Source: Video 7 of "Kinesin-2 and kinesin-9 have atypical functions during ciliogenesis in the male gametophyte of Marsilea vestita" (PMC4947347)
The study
The authors place dry Marsilea microspores in water, which starts the development of male gametes (spermatozoids), and use RNAi to silence one kinesin at a time. They then examine cell division, differentiation, cilia and the behaviour of released gametes. A normal spermatozoid is a corkscrew-shaped cell with about 140 cilia.

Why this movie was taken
It is the live record of spermatozoids from gametophytes treated with double-stranded RNA against MvKinesin-9B, added at hydration. Controls and other knockdowns were filmed in separate movies. Single panel, greyscale differential interference contrast (DIC), no fluorescent marker; live cells in culture medium in a shallow dish with a coverslip bottom. Samples in the study were viewed 10.5 to 16 h after hydration. The methods state 30 frames per second; the printed clock runs from 17:45:28.942 to 17:45:48.166, about 19 s over 481 frames. No scale bar.

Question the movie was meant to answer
What do spermatozoids look like and how, if at all, do they move after MvKinesin-9B silencing?

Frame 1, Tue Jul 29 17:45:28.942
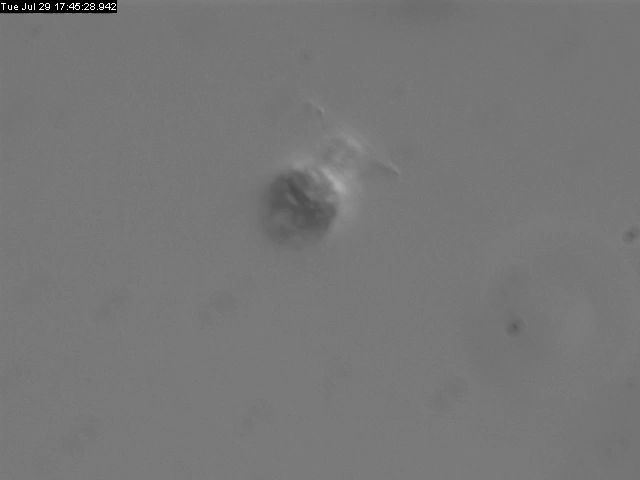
This is a male gamete of a water fern, a cell normally built for one short swim to an egg. During differentiation, a Marsilea spermatozoid makes its basal bodies de novo and arrays them along a microtubule ribbon, while its nucleus elongates and the cell coils into a corkscrew. About 140 cilia along the coil then drive it through water, and a round cytoplasmic vesicle carrying leftover cytoplasm and plastids typically trails behind until it is shed. In other ciliated cells, kinesin-9 motors associate with the axoneme and affect beating. Silencing MvKinesin-9B therefore tests whether this motor is needed to build the gamete, to power its cilia, or to coordinate them.

The gamete shown is out in the medium, with no spore wall around it. A rounded body full of coarse, refractile inclusions, probably the cytoplasmic vesicle with its plastids, adjoins a smaller, looser region that is probably the coil. Thin projections reaching out beyond that region are probably cilia or bundles of them, so some ciliary assembly seems to have occurred. No open, evenly wound corkscrew is resolved, but the cell's orientation and shallow focus could hide one. A single frame cannot show whether the cilia beat or the cell swims.

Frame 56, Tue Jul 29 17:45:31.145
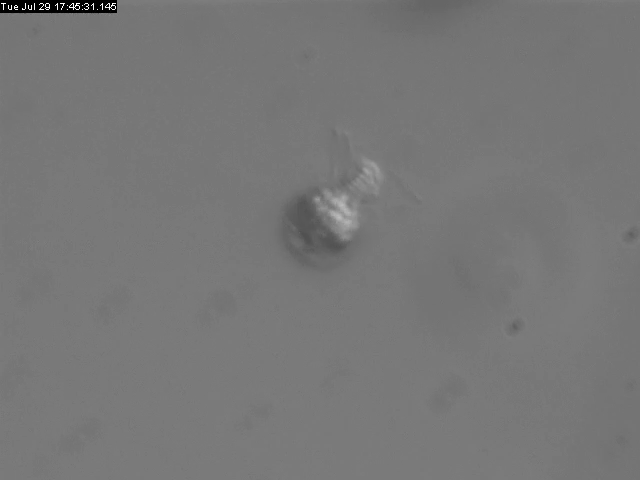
The gamete has built its coil and is probably spinning about it: as it comes into better focus, the smaller region resolves into several tight gyres stacked against the vesicle. This answers my earlier doubt about an evenly wound corkscrew. MvKinesin-9B silencing therefore did not prevent coiling in this cell. In the vesicle, coarse granules, probably plastids with starch, pack against the coil, leaving a paler, membrane-bounded pocket at the far side. The granules change from frame to frame inside a nearly fixed outline, and a similar face comes round again after about 0.8 s, as rolling on the coil axis would produce.

The cell makes little headway, ending less than half a vesicle width away after about 2 s, roughly sideways to its coil axis. That alone is no sign of a defect: an untreated gamete filmed for the same study also spins in place with its vesicle attached. Long projections beside the coil, probably ciliary bundles, keep changing position and shape, so the cilia are probably beating and turning the cell. Passive flow could add to the drift, and the sampling is too coarse for a beat frequency or waveform.

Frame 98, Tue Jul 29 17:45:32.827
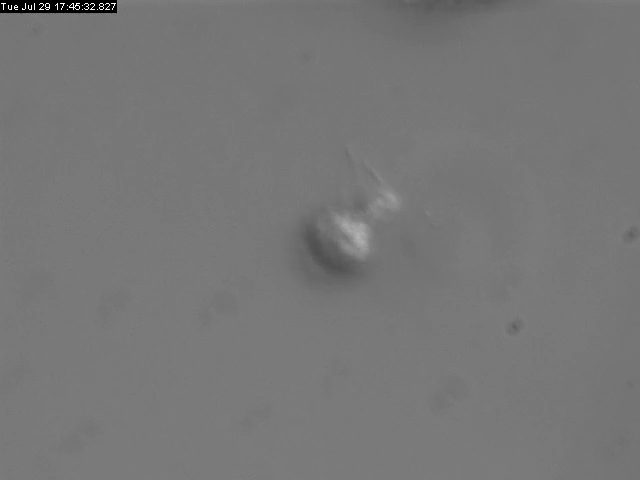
The gamete keeps turning in place: over 1.7 s it shifts by only about a third of a vesicle width, without advancing along its coil axis, while the granules in its vesicle pass across the coil-side face and a similar face returns after about 0.7 s. Its structure looks well formed. When sharply focused, the coil shows a regular series of close-set gyres running from the vesicle to a wider free end, which strengthens the case that MvKinesin-9B silencing left coiling possible in this cell. The vesicle remains attached, with its paler pocket opposite the coil.

Long projections, probably cilia or ciliary bundles, flank both sides of the coil and reach beyond it, much as they do in the untreated gamete, and keep changing angle and spacing while the coil tilts slightly. Beating that yields rotation more than forward thrust would explain this, and nothing here requires poor coordination. Drag from the vesicle or contact with the dish could limit progress. Sharpness comes and goes twice, so the cell may be bobbing in depth, but refocusing could do the same, and it also hides cilia.

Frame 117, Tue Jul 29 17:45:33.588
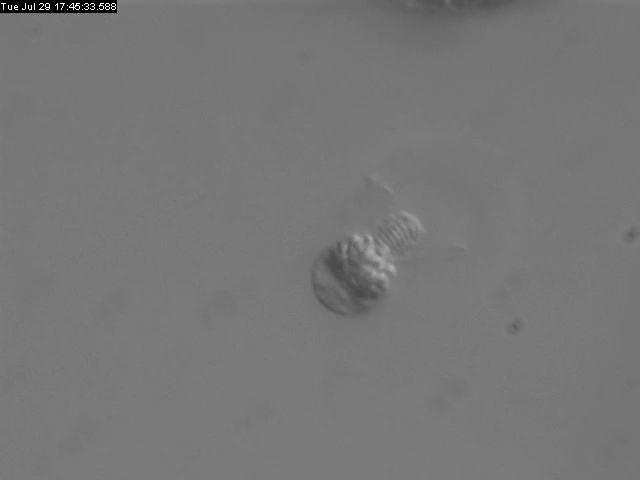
The gamete drifts sideways while it spins. Over the last 0.4 s the vesicle and coil move together by roughly a third to half a vesicle width, mostly across the coil axis, and the coil swings by about 20° and partly back. The vesicle's granules change continuously, and faces seen shortly before have come round again after about 0.7 s, as expected if the cell turns about 1.4 times per second. An untreated gamete filmed for the same study turns at nearly the same rate, and its coil also swings to and fro once per turn, so a swing of this size need not mean unequal or failing cilia.

The probable cilia are the likely source of the rotation. Strands on both flanks change angle within 0.1 to 0.2 s, and one goes from crossing beyond the free end of the coil to projecting from near the vesicle. Passive flow could supply part of the drift, and no freely suspended particle nearby is clear enough to test this. About six regular gyres stay tightly stacked throughout, so no defect in coiling shows here.

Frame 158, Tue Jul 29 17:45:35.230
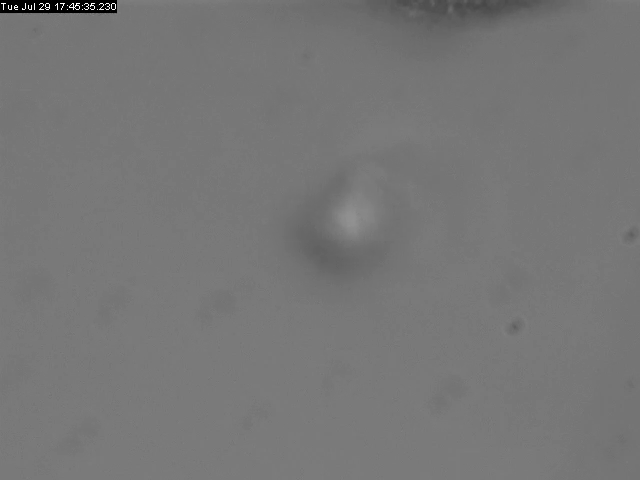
The gamete most likely changes depth here while still holding its place. For the first 0.8 s it shifts back and forth by a fraction of a vesicle width, with its coil pointing much the same way, and its granules keep changing as the turning continues. Then vesicle and coil blur together within about 0.5 s, while the blurred cell shifts roughly half a vesicle width, oblique to the coil axis. A spinning cell whose axis tips could lift or sink as a whole. However, the larger body at the field's edge gains visible texture meanwhile, so refocusing is an equally good explanation.

Before the blur, probable ciliary bundles on both flanks keep changing angle and spacing, consistent with continued beating. The coil briefly looks longer and slimmer with its gyres intact, probably because the cell tilts or rolls. Once the cell is blurred its rotation can no longer be followed.

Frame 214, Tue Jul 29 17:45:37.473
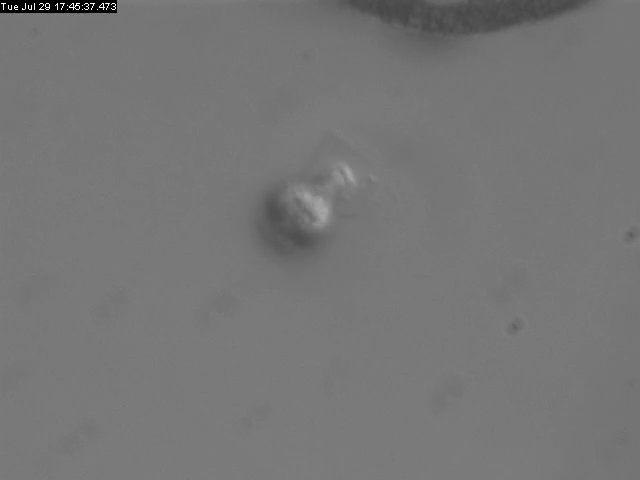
The gamete is probably bobbing and pivoting, and then is shoved sideways. Within 0.4 s of the last blur the vesicle and coil sharpen somewhat, then blur again over the next 0.8 s, while the large body at the field's edge changes little. This favours real changes in the cell's depth over the refocusing I rated equally likely. The later return to focus is less clear, because the edge body's outline and texture change too. While the cell is blurred its rotation cannot be followed.

The coil swings around the vesicle by a few tens of degrees and partly back. In the last 0.16 s the vesicle shifts by about two thirds of its width, mostly across the coil axis, the fastest displacement so far. A thin projection beside the coil, probably a ciliary bundle, is straight at first, then appears at another angle, and is now bent. A brief change in the balance of ciliary forces would explain the shove, although flow could do so too. The vesicle remains attached, and a few gyres are again visible, so the coil survives this motion.

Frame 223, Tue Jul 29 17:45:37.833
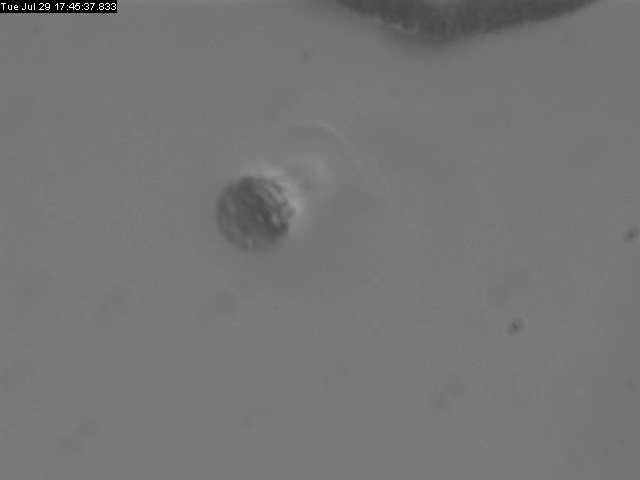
The gamete gets another quick shove, this time with its vesicle partly leading. It barely moves for the first 0.2 s, then shifts about half a vesicle width within roughly 0.16 s, oblique to the coil axis and a little slower than the sideways shove just before. In a fern gamete that is progressing, the vesicle typically trails. A brief imbalance among beating cilia could give such a jerk, though a pulse of flow remains possible.

A thin strand beyond the coil's free end, probably a ciliary bundle, lies nearly straight and then appears as a broad arc about 0.1 s later. This fits continued bending, although the strand may not be the same one.

The vesicle's granules are now crisp while the still-attached coil is blurred, so the two lie at different depths and the cell is probably tilted. The body at the field's edge also changes in texture, so refocusing probably contributes here; the gyres' condition cannot be judged.

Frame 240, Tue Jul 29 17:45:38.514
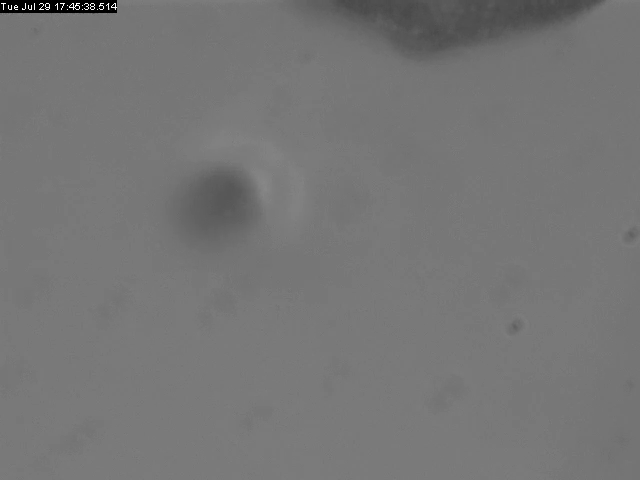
The gamete drifts with its vesicle leading, leaving the spot where it had been turning. After a tiny shift back toward the coil side, it travels about 0.6 vesicle width in 0.56 s, mostly in one direction away from that side. Added to the two shoves before it, this carries the cell nearly two vesicle widths in little more than a second, further than the untreated gamete of the same study strays in a second. Cilia could push the cell this way, but none is resolved well enough to show it, and passive flow would also fit.

The vesicle's granules blur within about 0.25 s, and by the end the whole cell is indistinct, so it has probably risen or sunk. The body at the field's edge also changes outline and extends farther into view, leaving refocusing or movement of the dish possible. It shifts in a different direction from the gamete, however, so a simple sideways dish movement cannot explain the drift. The coil is now only a pale halo beside the vesicle; its gyres, attachment and rotation cannot be judged.

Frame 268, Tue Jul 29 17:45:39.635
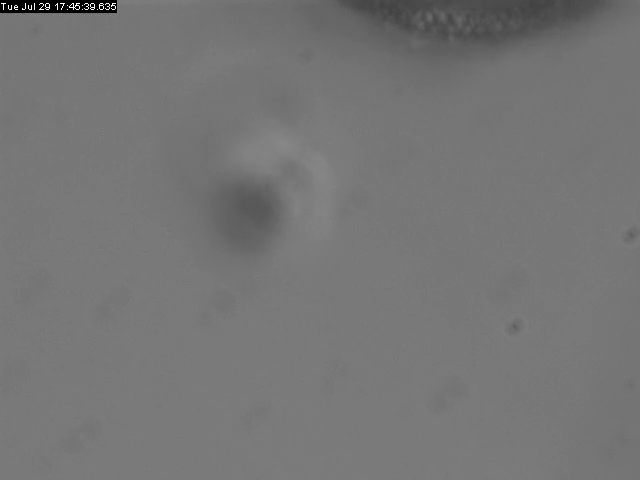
The gamete reverses course, so its vesicle-first drift was an excursion and not the start of a sustained run. It goes about half a vesicle width further in the first 0.2 s, then turns back toward the coil side and covers nearly a full width in the remaining 0.9 s, with its fastest return step midway. The net gain is only about 0.4 vesicle width. Steady flow in one direction cannot explain this turn. A change in the direction of the cilia's net force could, but so could flow that changes direction, and no cilia are resolved.

A faint lobe reappears beside the vesicle on the coil side and moves with it, so the coil is probably still attached, though its gyres cannot be judged. The vesicle is most diffuse near the turn and then becomes somewhat more compact. Over the same period, the body at the field's edge gains crisp surface granules and changes outline, so refocusing probably contributes and depth changes in the gamete cannot be read securely.

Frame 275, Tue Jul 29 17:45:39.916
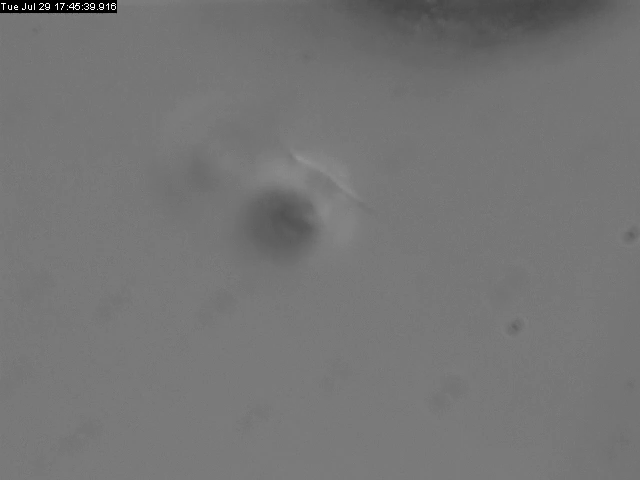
The gamete is still on its way back from its excursion: it travels a little under half a vesicle width in about 0.28 s, slowly at first and then fairly evenly. It moves obliquely to the line joining vesicle and coil rather than coil-first, so the net force on it does not point along the coil, whether it comes from the cilia or from flow.

A long, thin strand, probably a cilium or ciliary bundle, emerges across the outer side of the pale coil region. It goes from a faint trace to a crisp, gently bent line more than a vesicle width long within about 0.16 s, and travels with the cell. Cilia therefore probably persist even when blur hides them, so their absence from the last two notes meant little. Its appearance does not prove a stroke, because the body at the field's edge loses its sharp granules meanwhile, which points to a change of focus. The vesicle gains only slight internal detail, and the gyres remain unreadable. A second, blurred body becomes visible about a vesicle width away on the other side of the cell.

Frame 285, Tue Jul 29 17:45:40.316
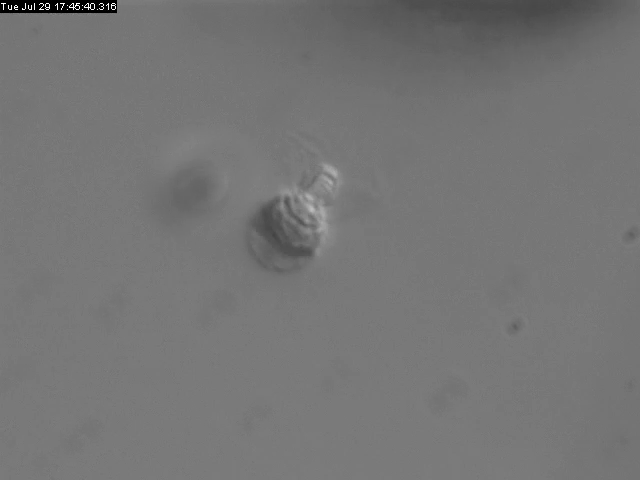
The gamete has come through its excursion structurally intact: the coil is still joined to the vesicle and again shows several close-set gyres, confirming the attachment I could only infer while it was blurred. The coil sharpens first, then the coil-side part of the vesicle, and last the clear pocket on the far side, so the cell is probably tilted in depth. The edge body loses definition as this happens, so a change of focus probably contributes. Curved ridges now cross the coil-side half of the vesicle; I called this material granules, but some could be wider posterior gyres wrapped around it.

The vesicle shifts by only about a tenth of its width in 0.4 s, so the cell is again holding its place. The long strand shrinks to a short piece within about 0.12 s, and several fine strands then appear beside the coil, probably cilia. They may be beating, but the focus change prevents reading strokes. The blurred body nearby also becomes more distinct, rounded and smooth, with no coil or cilia to be seen.

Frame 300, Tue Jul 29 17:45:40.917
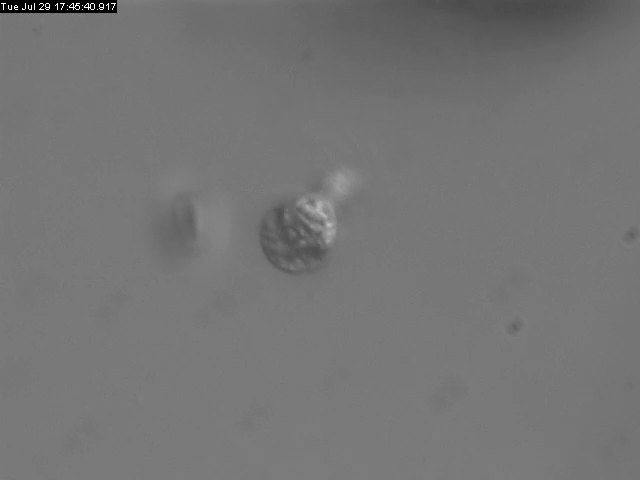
The gamete stays nearly in place while its surface keeps turning over: it creeps about 0.2 vesicle width in 0.6 s, mostly late and oblique to its coil axis. The coil keeps its angle to the vesicle but loses its gyres within about 0.3 s, as the far side of the vesicle sharpens. The cell therefore probably lies tilted, with the coil and far pocket at different depths, whether it is pitching or the focus is moving.

The vesicle's ridges break into rounded granules within 0.08 s, and some ridges return at the end, while granules show inside the pocket I called clear. Rolling about the coil axis, as in the sharply focused stretches earlier, would bring different contents into view in this way, so ridges and granules may simply be different faces of one vesicle.

Probable cilia above the coil form a faint arc and then fade, giving no readable beat. The blurred neighbour moves about 0.4 vesicle width and looks narrower, as a flattened body would when turning. Its different path argues against one uniform flow carrying both, unless flow varies with depth.

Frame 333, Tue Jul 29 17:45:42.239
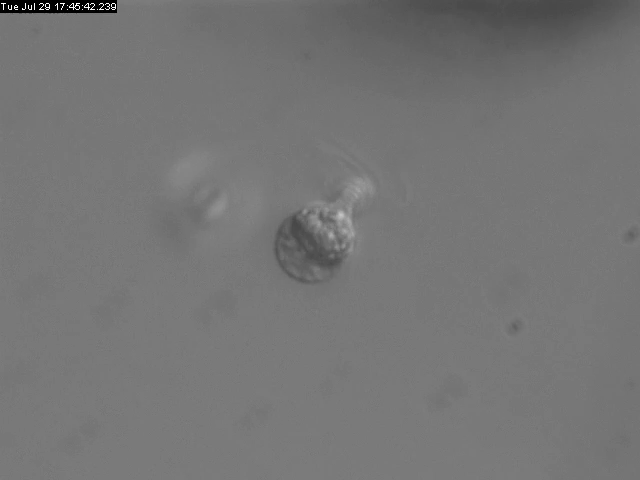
The gamete is turning about its coil axis and swaying as it does so. Faces of the vesicle seen earlier come round again after about 0.75 s, so the cell makes roughly 1.3 turns per second, close to the untreated gamete of the same study. Meanwhile it slips about a quarter of a vesicle width across its coil axis within 0.45 s, mostly in one quick step, then slides partly back and edges forward again. The blurred neighbour stays still during that step and only later drifts and turns, so one shared flow is unlikely and the gamete's own cilia become the better explanation.

From about 1.1 s, the coil's gyres return while the vesicle rim stays crisp and the edge body changes little, so the cell has probably pitched, bringing its coil level with the vesicle. Several fine, nearly parallel arcs appear along the coil's flank, probably neighbouring cilia bent the same way, as expected if they beat in concert; no stroke can be followed. The pocket looks paler again and the coil-side mass more granular, which the rolling accounts for.

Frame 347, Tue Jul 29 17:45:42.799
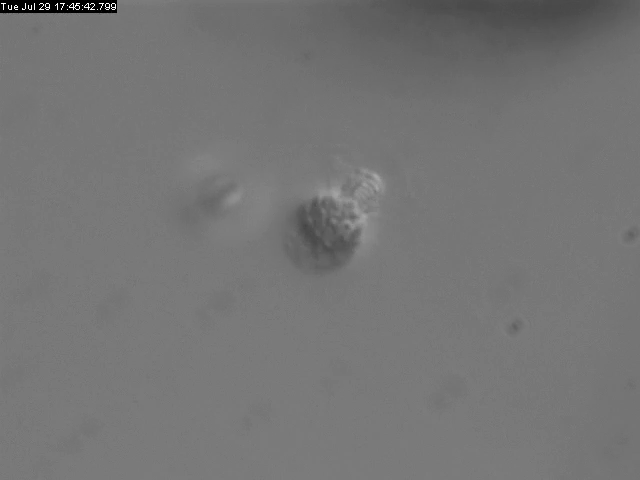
The gamete goes on rolling, and its axis tips. For about 0.35 s the vesicle stays almost in place and its rim stays sharp, yet the coil-side mass keeps changing from rounded granules to curved, then slanting, ridges. Turning about its long axis explains this better than refocusing, since views like these also appeared about 0.75 s earlier. Whether the ridges are plastids in rows or wider posterior gyres is still open.

In the last 0.2 s the far pocket blurs while the coil looks broader, its gyres becoming curved, partly nested bands, as expected if the cell tips toward a more end-on view. The edge body changes little, again favouring real tilt. The gamete also steps less than a fifth of a vesicle width roughly coil-first, a small sway and not a run.

The neighbour drifts the same general way, but steadily and earlier, so flow alone fits poorly. Arcs beside the coil fade and only short strands remain; ciliary torque is the likely cause of the rolling, but no beat is readable.

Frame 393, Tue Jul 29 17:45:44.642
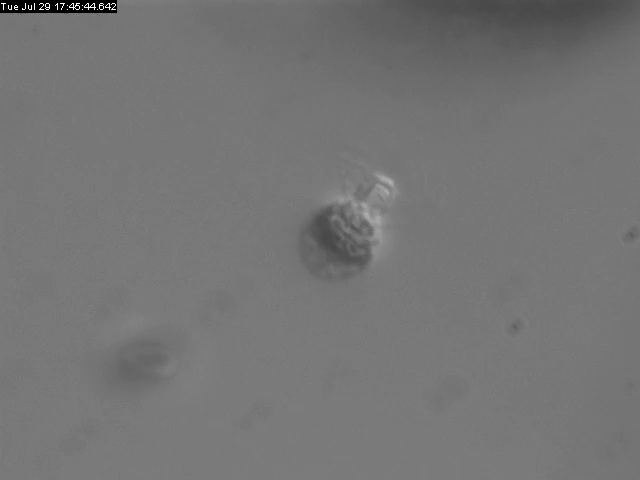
The gamete spins steadily in place while its neighbour travels, so a single uniform flow cannot carry both. The same nested ridges and the same view of the coil return about every 0.7 s, always in the same order and never in reverse, so this is continuous rotation at about 1.4 turns per second and not rocking. The untreated gamete of the same study spins in place at nearly this rate. With each turn the vesicle sways about a quarter of its width to one side and back, as an off-centre body would when it rotates. The ridges pass from nested arcs to winding folds within each turn and remain unassigned.

Probable cilia sweep across the outer flank as broad arcs, fade, reappear, and end as straighter strands, consistent with beating that drives the rotation.

The neighbour, nearly still for 0.3 s, then covers over two vesicle widths, changing between round and narrow outlines like a tumbling disc. It shows no coil, vesicle or cilia, so it is probably inert, carried by flow at its own depth or by the gamete's own ciliary current.

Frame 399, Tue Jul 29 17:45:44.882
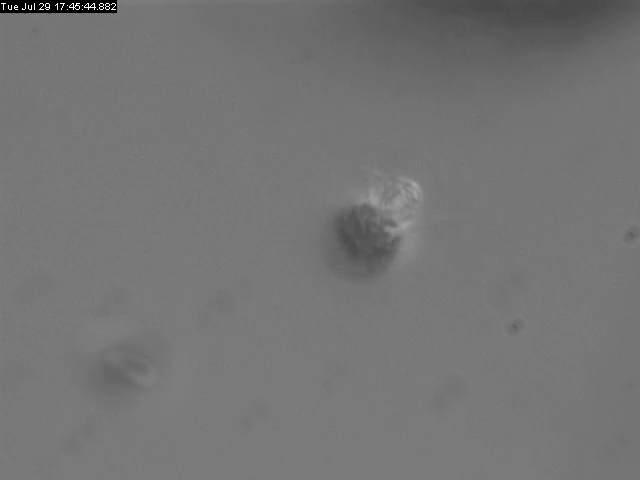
The gamete goes on turning while it is pushed obliquely to its coil axis. It barely moves for the first 0.1 s, then speeds up, shifting about a third of a vesicle width in all, a little more than the sway of each turn so far. The neighbour meanwhile moves steadily the opposite way, turning as it goes. This is good evidence against one shared flow, although local eddies or flow that differs with depth remain possible. Forces from the gamete's own cilia are the likelier cause.

Within about 0.16 s the vesicle's nested ridges become slanting bands and then a granular texture, the same succession as in earlier turns. The far pocket then blurs while the coil broadens into a rounded lobe with curved, overlapping bands, probably gyres seen more nearly end-on. The edge body hardly changes, favouring real pitching over refocusing.

Strands on the coil's outer flank fade, and a thin projection, probably ciliary, extends from the opposite side near the coil–vesicle junction. No beat cycle can be followed.

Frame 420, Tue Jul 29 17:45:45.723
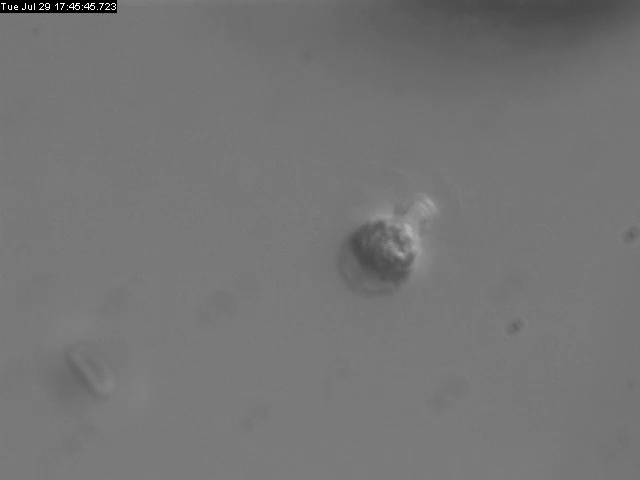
The gamete keeps spinning, and its axis swings as it turns. The view of nested ridges with a clear, box-like coil, last seen about 0.7 s before, comes round again midway through this interval, so the rate of about 1.4 turns per second holds. The vesicle jumps about a fifth of its width in 0.16 s, slides partly back over the next 0.25 s, then moves off again, a net quarter width mostly across the coil axis. Such to-and-fro shifts recur with the rotation, while the neighbour drifts steadily the other way, so they probably come from the turning of the cell and not from shared flow.

The broad coil lobe narrows within 0.16 s, so the near end-on view was again brief. The coil then swings about 15° over the last half second, and transverse gyres show near its free end. The far pocket regains a crisp rim while the edge body hardly changes, favouring pitching over refocusing.

Faint arcs, probably cilia, spread around the coil, fade, and return along its outer flank.

The neighbour now has a smooth, rod-like profile without visible cilia, as a flat body has edge-on, so it is unlikely to be a gamete.

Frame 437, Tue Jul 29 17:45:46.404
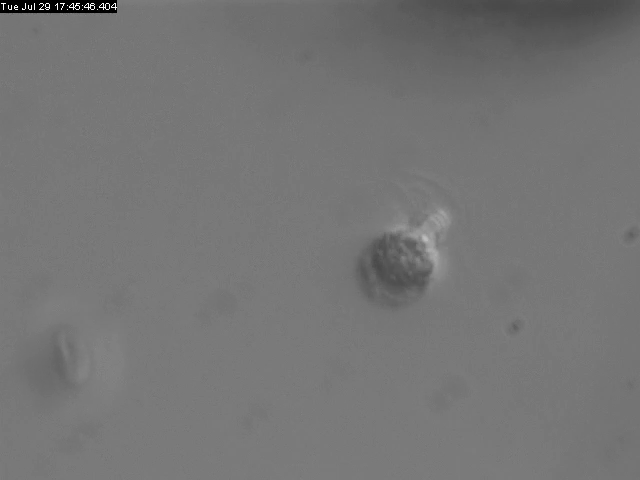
The gamete completes nearly another turn, wobbling as it spins. The vesicle lurches about a quarter of its width in 0.12 s, slides partly back over the next 0.25 s, then creeps onward, mostly across the coil axis. The coil swings about 20° toward one side in 0.24 s and returns over the next 0.3 s. One swing and return take little less than one rotation, so the wobble is probably that of a lopsided body, coil and heavy vesicle, turning about an axis slightly off its own. Continuous rotation brings it back each time, and no reversal of ciliary force is needed. The untreated gamete swings in the same rhythm. The neighbour keeps drifting and turning steadily one way, so shared oscillating flow fits poorly.

At the extreme of the swing the coil broadens and shows bands near its free end, then narrows, while the vesicle's ridges curve, wind and become granular in the order seen in earlier turns. The edge body hardly changes, which again argues against refocusing.

Several nested arcs, probably cilia, persist around the coil's free end and outer flank, shifting each time. MvKinesin-9B silencing thus leaves this cell with apparently motile cilia, but no single beat can be followed.

